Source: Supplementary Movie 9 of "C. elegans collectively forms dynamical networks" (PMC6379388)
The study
The authors grow very large numbers of C. elegans on dog food agar, where the worms are kept in the dauer state (a starvation-like larval state induced by crowding), and film them on glass, plastic and agar. They vary worm density, humidity and genetically determined motility, and compare the worms with a computer model of self-propelled particles.

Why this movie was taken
It belongs to the single-worm tracking, which describes how worms behave when few are present (about 1 per square mm in the text). The view is a single greyscale panel, with worms bright on a dark background; no fluorescent marker or treatment is mentioned for this movie. The genotype is not stated, but is probably wild type. The movie caption says a glass surface, whereas the main text describes the plastic inner surface of a Petri plate lid. The printed clock runs from 0 to 3470 s; playback is stated as 500 times real time. Scale bar 1 mm.

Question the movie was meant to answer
How do sparsely spaced worms move over time, alone and when they meet another worm?

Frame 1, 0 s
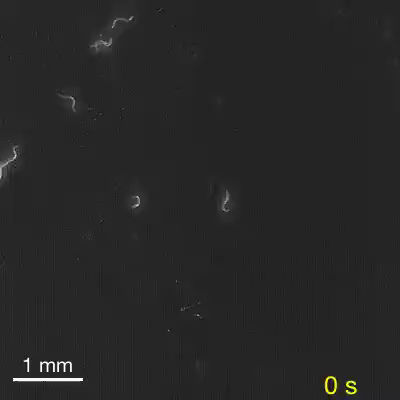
The system is a sparse population of C. elegans, probably mostly dauer larvae: thin, non-feeding animals that live on stored fat and can disperse when crowded and starved. A worm crawls on its side. Motor neurons drive dorsal and ventral body-wall muscles in alternation, so a bend travels along the body and pushes against the surface. In other work on moist surfaces, the capillary pull of a thin water film presses the worm down and provides grip, and it can also draw touching worms together. Smooth plastic or glass offers no groove like the one a worm presses into agar, so some slip is likely. The experiment asks what path each worm's own motor activity produces, and whether contact changes it.

At the start, roughly half a dozen worms or small groups share about 30 square mm, well below one per square mm, so most have no neighbour within reach. Several hold S-shaped or hooked postures, as expected of undulating bodies, while one isolated worm is bent into a C, a turn or simply one phase of its wave. A crumpled shape near another worm, and a thicker, branched one at the field's edge, may each be two worms already in contact. A single frame cannot show who is moving, or which end is the head.

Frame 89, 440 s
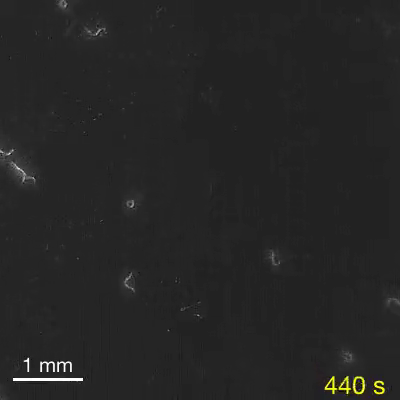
The worms are actively crawling, and steady body waves carry several of them round in arcs and loops. Free worms cover roughly 0.5 to 1 mm per minute, about one or two body lengths, although links between animals are tentative where tracks come close. One that starts mid-field sweeps a broad arc, then from about 80 s circles alone in one small area, turning through more than two full clockwise circles (as viewed) whose radius varies from about 0.1 to 0.4 mm. At least three others loop in the same sense. A worm crawls on its side, so a small, lasting bias toward its dorsal or ventral side would bend its path into a circle; that is probably what happens here.

One worm that arrived from the top of the field curves round and ends coiled into a tight ring, probably a deep omega-type turn in which one-sided muscle contraction points the head a new way.

The crumpled group soon gave way to separate worms, supporting the idea of two animals in contact. By the field's edge, worms met later and, by 440 s, at least two lay side by side with forked ends. Such alignment could come from capillary attraction, or simply from crawling along one another. Contact can therefore be temporary, though nothing here shows what ends it.

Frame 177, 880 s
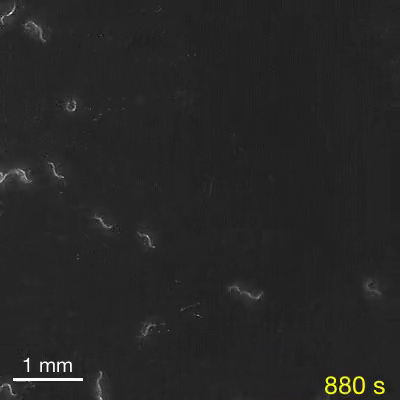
The worms differ in how far their crawling takes them, and circling is one reason. The mid-field circler completes another clockwise loop, about 0.3 mm in radius, by 500 s. Probably the same worm then drifts aside and loops again from 740 to 880 s, so constant crawling leaves it within about 1 mm. One worm near the far edge stays within about 0.5 mm throughout, and another, in the upper part of the field, barely leaves its spot from 660 s while its body goes from nearly straight to hooked to ringed. Their muscles still bend the body, so probably frequent turning, or slip where the water film gives poor grip, cancels progress. Others cover about 1 mm per minute on straighter paths.

Contacts also vary in duration. Two worms side by side near the lower edge at 660 s had apparently separated by 740 s. Two others meet tip to tip at about 620 to 630 s and still seem joined at 880 s, forming a body about 0.5 mm long, longer than its neighbours. The edge group persists and gathers into parallel strands at 740 s, so worms slide along each other while staying attached. That favours adhesion, probably capillary, over chance alignment, though members may be exchanging out of view.

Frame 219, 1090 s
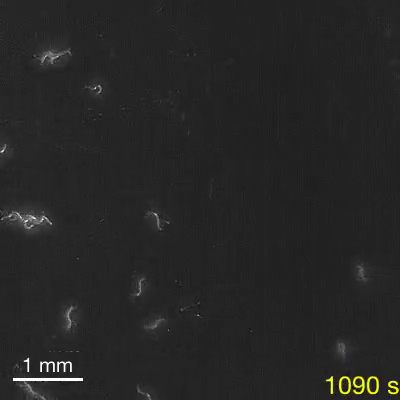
Contact is now building small groups that last, while unattached worms keep crawling and curving. The edge group comes fully into view as a bundle of at least three or four parallel bodies. A nearby solitary worm reaches its end by 950 s and is merged at 980 s. By 1020 s one worm lies free beside the bundle and crawls off; whether it is the same animal cannot be told. Members therefore do exchange. The bundle turns and reshapes but travels little, probably because adhesion, plausibly capillary, couples bodies pushing in different directions.

The earlier joined pair stays compact and covers roughly 1.3 mm in 210 s, slower than free worms, so attached animals can still progress together. Two or three worms in the upper part of the field approach end to end at 980 s and are entangled by 1060 s. By contrast, two mid-field worms pass within about 0.1 mm at 900 s and move apart, so any attraction must act over a very short range. One of them then loops clockwise, about 0.2 mm in radius, between 930 and 1060 s, before crawling on.

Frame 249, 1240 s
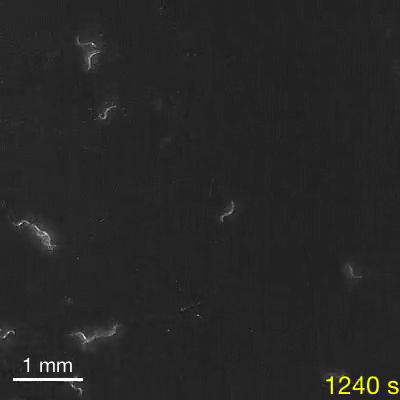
Contact is now clearly reversible, since worms in touch keep making their own body waves. The upper tangle opens into two separate worms by 1120 s, so it was a pair, but they rejoin by 1140 s and crawl on in loose contact, meeting only near their tips at 1240 s. Undulation probably peels them apart, while capillary pull recaptures them at short range. The large bundle lasts throughout, spreading into parallel strands, bunching and stretching again with little net travel, as expected if its members pull against one another.

Near the lower edge, free worms converge on the compact pair and by 1240 s form a chain about 0.7 mm long, probably three animals or more, though identities blur.

Solitary worms steer themselves: one near mid-field crawls roughly 1.4 mm by 1190 s, coils at 1200 s, then curves back without contact. The worm near the far edge repeatedly coils and stays local, whereas a hooked worm below the upper pair straightens and advances slowly, suggesting that individuals switch between turning and travelling.

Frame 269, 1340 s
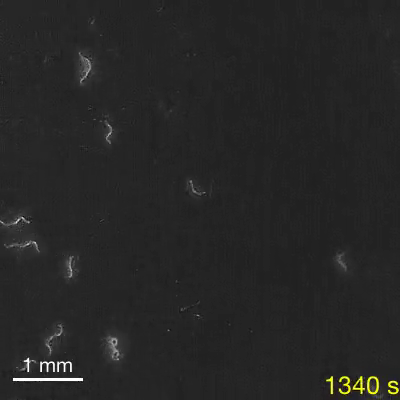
The worms' own body waves now break the largest groups apart, so adhesion lasting minutes is still reversible. The edge bundle knots at one end by 1260 s, sheds a short piece by 1300 s, and splits again into two long, wavy bodies by 1340 s. Probably, members crawling in different directions pulled lengthwise against a weak, plausibly capillary bond; thinning of the water film could also have loosened it.

The lower chain divides by 1280 s, and its halves are almost 0.9 mm apart by 1340 s. One forks at 1320 s and the other shows two rings, so each is probably a pair and the chain likely held about four worms. By contrast, the upper pair aligns side by side by 1260 s and stays together, moving little; a longer contact line may hold better than touching tips.

The solitary mid-field worm hooks sharply at 1280 s, then crawls back about 0.7 mm without contact, a self-generated turn or reversal.

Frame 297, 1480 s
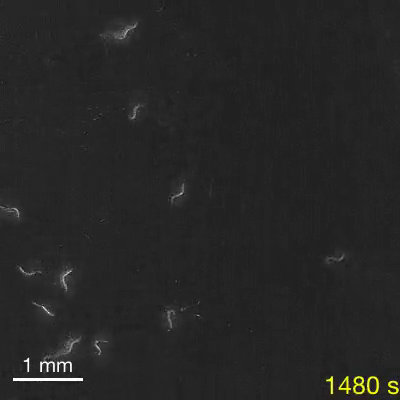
The remaining groups near the lower edge largely unbundle into single worms and small pairs, again suggesting that body waves can overcome the probably capillary bond. The ringed pair uncoils and stretches end to end by 1380 s. By 1410 s one worm lies clear of it and then crawls about 0.8 mm away, while its likely partner coils at 1440 s and is open and hooked by 1480 s, consistent with a turn after parting. Pieces of the old edge bundle fork, meet and separate, so membership is mixed. The lowest group stays thick and may have regained a worm, although tracks are ambiguous there.

The upper pair does not stay put as it seemed to before: still attached, it travels about 0.7 mm, so coupling slows progress without stopping it. The mid-field worm crawls about 0.8 mm, hooks near 1410 s and returns without contact. Such self-generated turns keep it local despite steady crawling, much as the far-edge worm remains.

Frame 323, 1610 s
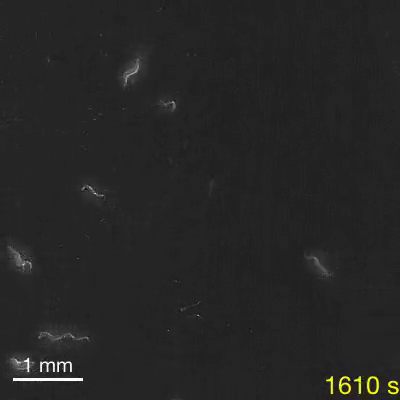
Contact dominates again: within about a minute the sparse worms meet and stick, including two that were alone. The solitary far-edge worm, coiled at 1520 s, meets a newcomer that entered from the field's margin. By 1590 s they form one thicker, aligned body, as expected if capillary pull (not measured here) lines bodies up once they are close; chance parallel crawling remains possible.

Near the lower edge, two worms join by 1500 s, another meets the thick group, and the two clusters fuse by 1540–1560 s. This bundle, probably of at least four worms, is already dividing by 1590 s, leaving an undulating end-to-end chain about 0.7 mm long, so fusion and splitting alternate. Another pair forms at the near edge and persists, folding and opening.

The mid-field worm crawls about 1 mm, turns without contact around 1550 s, then covers nearly another 1 mm. A hooked worm straightens and crawls out of view, showing a switch from turning to travel.

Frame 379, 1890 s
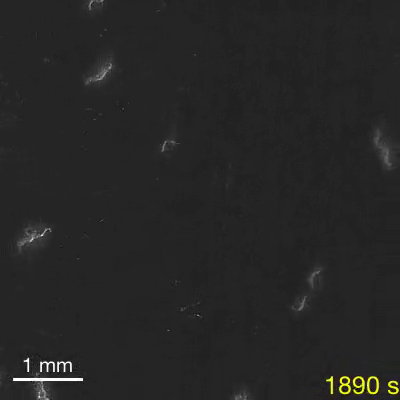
Attached worms now hold together for minutes while travelling little, whereas the free mid-field worm covers about 1 mm in 50 s, then probably crawls out of view. The upper pair stretches nearly end to end by 1660 s, folds, and opens into a three-armed shape at 1840 s, shifting only about 0.5 mm overall. The near-edge pair likewise extends to about 0.7 mm, then fans out several ends. Its worms probably slide along one another under an adhesive, perhaps capillary, bond while their body waves compete.

The far-edge pair lasts longest near one spot, compact until 1750 s, then stretches, and by 1890 s is two worms with a narrow gap. The lower chain and thick group refuse into one bundle by 1660 s, which shifts partly out of view.

Being solitary does not guarantee travel: one worm near the upper pair passes within about 0.3 mm without joining, again suggesting short-range attraction, and drifts only about 0.6 mm while bending. A long body entering at the far margin is probably another pair.

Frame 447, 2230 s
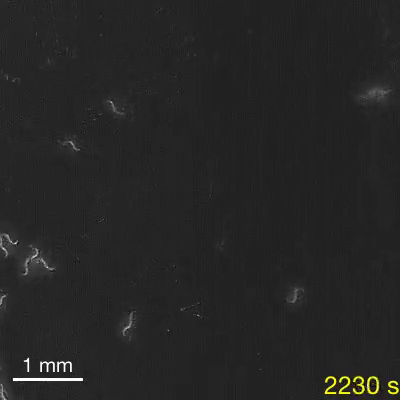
The contrast between attached and free worms persists: bonded pairs creep while some singles roam, yet being single does not ensure travel. The far-edge pair finishes separating by 1940 s, when its members are about 1 mm apart; one crawls out of view while the other coils, then stays within about 0.5 mm. The stationary animal is probably the original local worm, which suggests its own frequent turning or slip, rather than attachment alone, keeps it there.

The upper pair opens at 1940 s, realigns side by side by 2000 s and leaves the field after creeping about 1 mm in nearly 5 min. The near-edge pair crosses, stretches and bunches, then by 2230 s splays into two undulating bodies joined near one end. Short-range adhesion, plausibly capillary, probably holds that contact while the body waves pull the rest apart.

Near the lower edge, another pair stretches end to end by 2030 to 2040 s and is two worms by 2050 s, as expected if lengthwise pulling breaks the bond. One of them crawls about 0.9 mm between 2060 and 2140 s, then turns back without contact, another self-generated redirection.

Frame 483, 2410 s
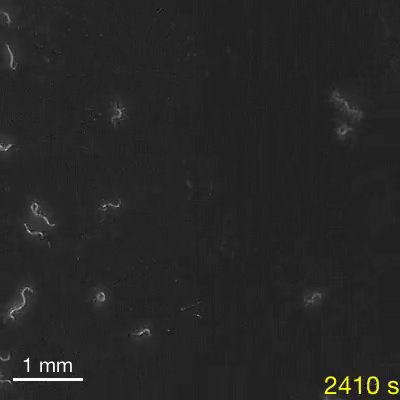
The sparse worms run through a fast cycle of meeting, sticking and separating. By 2260 s the near-edge pair and the worms at the field's margin have gathered into one tight knot, which then stretches lengthwise into a chain by 2290 s. A single worm peels off by 2320 s, and the rest divides into two groups by 2350 s. One lies as parallel bodies, then opens into two separate worms by 2410 s, so each split probably reflects body waves overcoming a weak, perhaps capillary, bond. The freed worm crawls on briefly, then coils into a ring alone, a self-generated turn.

An unattached worm curves steadily clockwise for about 3 mm in 180 s, most of a circle roughly 1 mm across, so it ends only about 1 mm from its start without touching anyone. A lasting turning bias therefore limits how far a fast crawler gets. Other singles bend continually within roughly 0.3 mm, probably slipping or turning often. The far-edge worms, probably a pair again, creep about 0.5 mm before a coiled animal emerges at one end of the body.

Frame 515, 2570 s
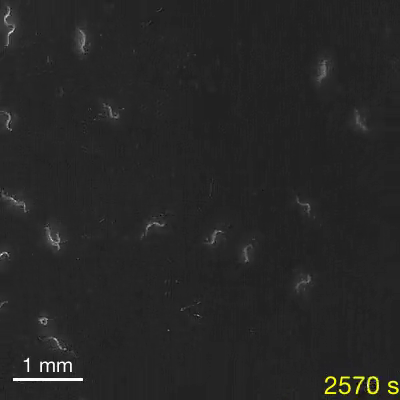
Several free worms are now in a travelling state, carrying them across nearly empty surface. One isolated animal sweeps an arc of about 3.3 mm in 160 s and ends nearly 3 mm from its start, so steady body waves with little turning give real dispersal. Another enters by 2490 s and crawls about 1.7 mm in 80 s, coming within roughly 0.5 mm of a second traveller without joining it.

Other singles still go almost nowhere. One toward the far margin alternates between ring and open postures within about 0.3 mm, which favours repeated turning over paralysis; slip may add to it.

The far-edge body was indeed a pair. It opens to a narrow gap at 2460 s, is compact again by 2490 s, stretches end to end by 2520 s and is about 0.9 mm apart by 2570 s, consistent with short-range, perhaps capillary, recapture until the body waves carry the worms beyond reach.

Toward the opposite margin, one of two separated worms crawls clear by 2430 s, while the body left behind forks at 2440 s and is therefore probably two animals itself. It mixes with arrivals, lies as at least three separate worms at 2490 s, forms a chain about 0.7 mm long by 2540 s, then apparently divides again.

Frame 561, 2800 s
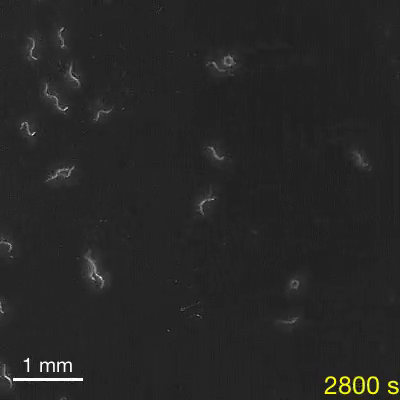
Attached worms remain mobile but slow, while single worms either roam or stay local without any partner. One thick body creeps about 1.4 mm in 230 s, then by 2800 s shows a ring beside a wavy worm, so it was probably a pair.

The forked body opens into three close, separate worms by 2610 s. Two link end to end by 2640 s and a lone animal, probably the third, curves away and round clockwise, meets them at 2730 s and is aligned with them by 2740 s. Its own curved path thus brings it back, and adhesion, plausibly capillary, takes over at touch. By contrast, three mid-field worms converge and two pass within about 0.1 mm around 2650 s, yet disperse unjoined.

One of these probably crawls a 3 mm clockwise arc, about 0.7 mm in radius, in 160 s around a local worm that stays within 0.2 mm and ends coiled. Another single bends continually but barely moves, suggesting turning or slip. Arrivals and splitting groups now crowd worms locally near the margin, so sparse animals need not stay evenly spaced.

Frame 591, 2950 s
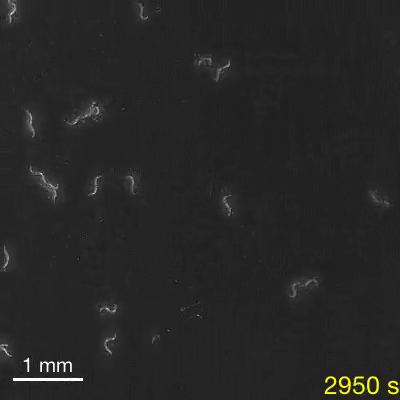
Capture and release run side by side, and a worm that stays put can become the site where a group forms. In the crowded part near the margin, one worm bends in place until 2880 s. A neighbour merges with it by 2900 s, and another joins by 2950 s. Beside them, two long bodies, perhaps each a pair, fuse by 2920 s.

Meanwhile the group near the lower edge, built from at least three animals, dissolves. One worm is free by 2900 s and crawls about 1 mm in 50 s, and the remainder divides in two by 2950 s. Strong body waves evidently still break the bond.

The ringed pair nearer the top is two worms by 2810 s and about 0.9 mm apart by 2900 s. One then stays and coils alone, while the other crawls a clockwise loop about 0.3 mm in radius that brings it back almost to touch its former partner at 2950 s. That gap is far too wide for capillary pull, so circling, not attraction, probably reunites them. Likewise, the two local worms toward the far margin link end to end by 2900 s, while two mid-field worms pass with bodies about 0.35 mm apart without joining.

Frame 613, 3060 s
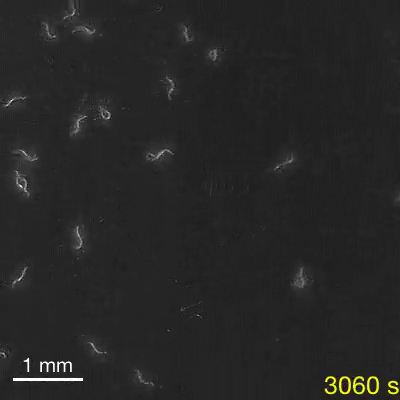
Contact between worms now looks like zippering. Two mid-field worms about 0.5 mm apart touch tip to tip in an arch at 2970 s, and by 2980 s they lie together as one short body. The pair stays joined at 3060 s, travelling roughly half a millimetre. Such fast lengthwise alignment fits capillary pull taking over once bodies touch, although their own crawling could have started it. The end-to-end pair toward the far margin likewise compacts by 2970 s and hardly travels.

Near the opposite margin, the fused body stretches into a chain, then divides by 3020 s. One part crawls away, while the other meets a neighbouring pair by 3040 s before the bodies partly separate again. The group around the local worm branches, then opens by 3060 s into a wavy worm and a coiled one.

Nearer the top, two worms curl round each other within about 0.1 mm at 3030 s, yet are well apart at 3040 s, and a third crawls close by without joining, so even near-touching does not bind them. A solitary mid-field worm advances about 1 mm in 110 s.

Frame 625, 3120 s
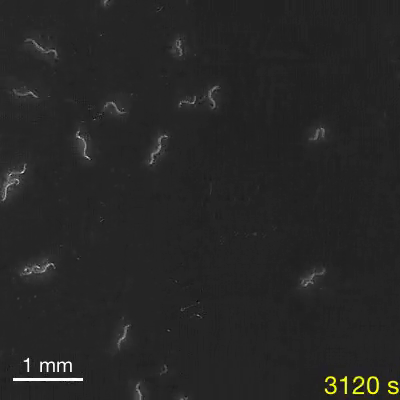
Worms are still being captured by touch, not by nearness. Near the margin, the opened group becomes two distinct bodies lying about 0.2 mm apart at 3080 s. They meet at their tips in a V by 3090 s, align into a chain by 3110 s, then begin to fork again by 3120 s. Below them, a free worm reaches others in a T-shaped contact at 3110 s, and all lie along one another 10 s later. This again fits capillary zippering, with body waves then pulling ends free. By contrast, two of the three upper worms almost touch at 3110 s, yet a gap remains at 3120 s, so any attraction must be very short-range.

The mid-field pair folds into a ring, then stretches without net travel; the far-edge pair also stays put. A lone mid-field worm advances about 0.6 mm, then slows in tight bends. Another single uncoils, moves slightly and coils again by 3110 s, again favouring repeated turning.

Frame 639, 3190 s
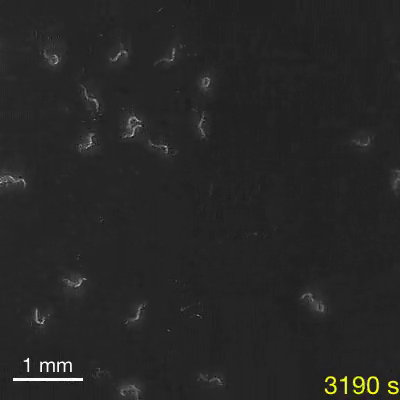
Contact partners are now probably swapped. A lone worm near the crowded margin curls at 3130 s, uncurls and crawls toward the mid-field pair, which stretches to about 0.5 mm by 3160 s and then shortens. By 3180 s the worm lies about 0.3 mm from it. By 3190 s one tangle and one separate worm remain, as if the newcomer bound one member while the other came free, though identities blur at contact. The body waves had perhaps already weakened the bond, letting a new, plausibly capillary, contact replace it.

Near the lower margin, the chain opens into a V at 3130 s, parts by 3140 s and is about 0.7 mm apart by 3190 s. The upper two worms nearly touch again at 3160 s, one coiled, yet end about 0.5 mm apart.

One free worm covers about 1 mm while the far-edge pair creeps about 0.35 mm. The lone worm seen earlier in tight bends opens and travels about 0.65 mm, a switch out of local bending.

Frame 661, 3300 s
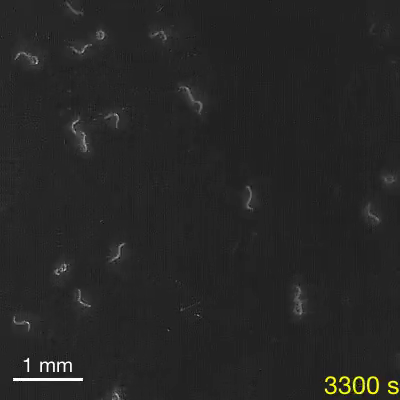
Contacts now look like brief bonds that worms exchange, with body waves breaking one while touch makes another. The mid-field tangle stretches into a chain by 3220 s. At 3240 s one member is apparently bound to the local worm beside it while the other lies free, although identities blur. The new pair branches, then lies nearly end to end at 3300 s. Nearby, two worms touch at 3210 s and part by 3220 s. One travels about 1 mm away; the other coils, and by 3260 s has probably joined another coiled worm, giving a body about 0.5 mm long. Touch, plausibly capillary, thus binds worms for times from about ten seconds to minutes.

Higher up, a worm crawls within about 0.15 mm of a probable pair at 3280 s, then moves off, so even a small gap avoids capture. The body near the lower margin splits by 3220 s. A free worm there covers about 0.9 mm, while the far-edge pair folds and stretches but shifts only about 0.2 mm, consistent with coupled bodies opposing each other.

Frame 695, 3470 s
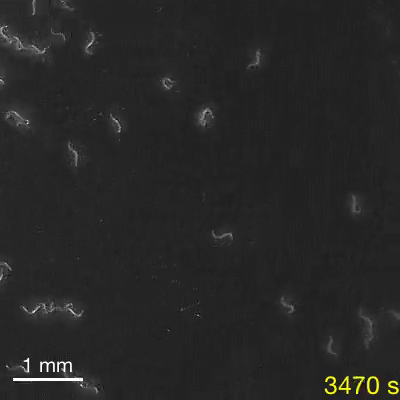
Touch is again gathering scattered worms into chains while solitary ones follow curved paths of their own. Near the lower edge, four worms lie separate at 3360 s; two or more have joined by 3380 s, and the group is a wavy chain about 0.9 mm long by 3470 s, probably at least three animals. Capillary adhesion plausibly holds them, since end-to-end links persist while each body keeps bending. Another chain, about 0.7 mm long, forms near the crowded upper margin.

Bonds still fail: the far-edge pair stretches, arches and splits by 3440 s, leaving one worm coiled, as after earlier partings. The mid-field pair stays attached, repeatedly stretching and bunching, yet creeps about 0.9 mm. The pair formed earlier from two coiled worms shortens by 3330 s, then runs clockwise round a circle of about 0.2 mm radius, just over one full turn in 120 s. Aligned worms, if it is still two, can thus circle together.

One lone worm advances about 1.5 mm in 170 s. Another sweeps a clockwise arc about 0.5 mm in radius, hooks sharply around 3420 s without contact, and ends only about 0.7 mm from its start. A local single bends within 0.15 mm. Each worm's own turning thus sets its spread, while contact temporarily couples those that meet.

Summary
Each worm, probably a dauer larva, crawls by sending muscle-driven bends along its body, while a persistent turning tendency bends its path into arcs and circles, so crawling and displacement differ widely. Touch adds temporary coupling: bodies join, align and slide, plausibly under capillary pull from a water film, until their undulations separate them.

At 0 s about half a dozen worms or small groups occupied the field. One worm circled alone through more than two turns by 440 s, and others looped until the end. A bundle of at least three or four gathered at the field's edge by 1090 s, captured and released members, then split around 1300–1340 s. Groups near the lower edge fused at 1540–1560 s and were dividing by 1590 s. Pairs lasted from about ten seconds to several minutes, creeping or staying local. Between 2410 and 2570 s, one worm swept a 3.3 mm arc, while another coiled and reopened within 0.3 mm. As more worms entered, contacts became frequent; partners probably swapped at 3190 and 3240 s. By 3470 s, chains had formed again while other worms remained alone.

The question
The movie largely answers this. Alone, worms move in circles and arcs, mostly clockwise as viewed: of 60 tracked stretches with strong turning, 48 went clockwise and 12 the other way. Loops were typically 0.15–0.4 mm in radius, with arcs up to about 0.7 mm. Travelling worms usually covered 0.5–1 mm per minute, occasionally more. Sharp turns and coils without contact (1200, 1550 and 3420 s) also redirect them, and some worms bend almost in place. On meeting, they often join and align (2970–2980 s), move slowly together, then part: the far-edge pair separates by 1940 s and another far-edge pair by 3440 s. Circling can also bring parted worms back together (2740 and 2950 s). Passing at about 0.1–0.4 mm often causes no capture (900, 2650, 2830 and 3030 s), so touch matters more than proximity. Capillarity is not shown directly here; according to its caption, a companion movie finds that higher humidity enhances attraction and alignment, and published modelling treats the surface tension of water around worms as the attractive force [PMC12665682]. Blurred identities and field exits prevent reliable contact lifetimes or joining probabilities.

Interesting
First, most loops share one sense of rotation. A worm crawls on its side, so a constant dorsal or ventral bias would circle it, with the sense set by which side is down. A shared sense could mean that most worms lie on the same side, or that body asymmetry matters. The excess is clear, but tracks are few and repeated stretches come from the same animals. Scoring which side is down, and filming the same worms after flipping the surface, would separate these.

Second, single worms seem to alternate between roaming and local bending. This resembles roaming and dwelling, but dwelling has not been observed in worms off food [PMC2762077], so patchy grip or very tight circling may fit better. Tracking individuals at higher frame rate across surfaces of mapped wetness would help.

Third, a worm sometimes coils soon after parting (1440, 2920 and 3440 s). Contact or release might trigger touch-evoked turning, but local worms also coil alone, so my confidence is low. Coiling rates after separation could be compared with matched solitary periods, in wild type and *mec-4* mutants, which lack gentle-touch sensation.

Fourth, visible bodies increase from about seven to nearly twenty, mostly on one side of the field. Spread from a nearby source, a humidity gradient or attraction to chemical cues could explain it. Wider-field filming, reversing the gradient, and *daf-22* worms, deficient in many ascaroside pheromones, would test these.

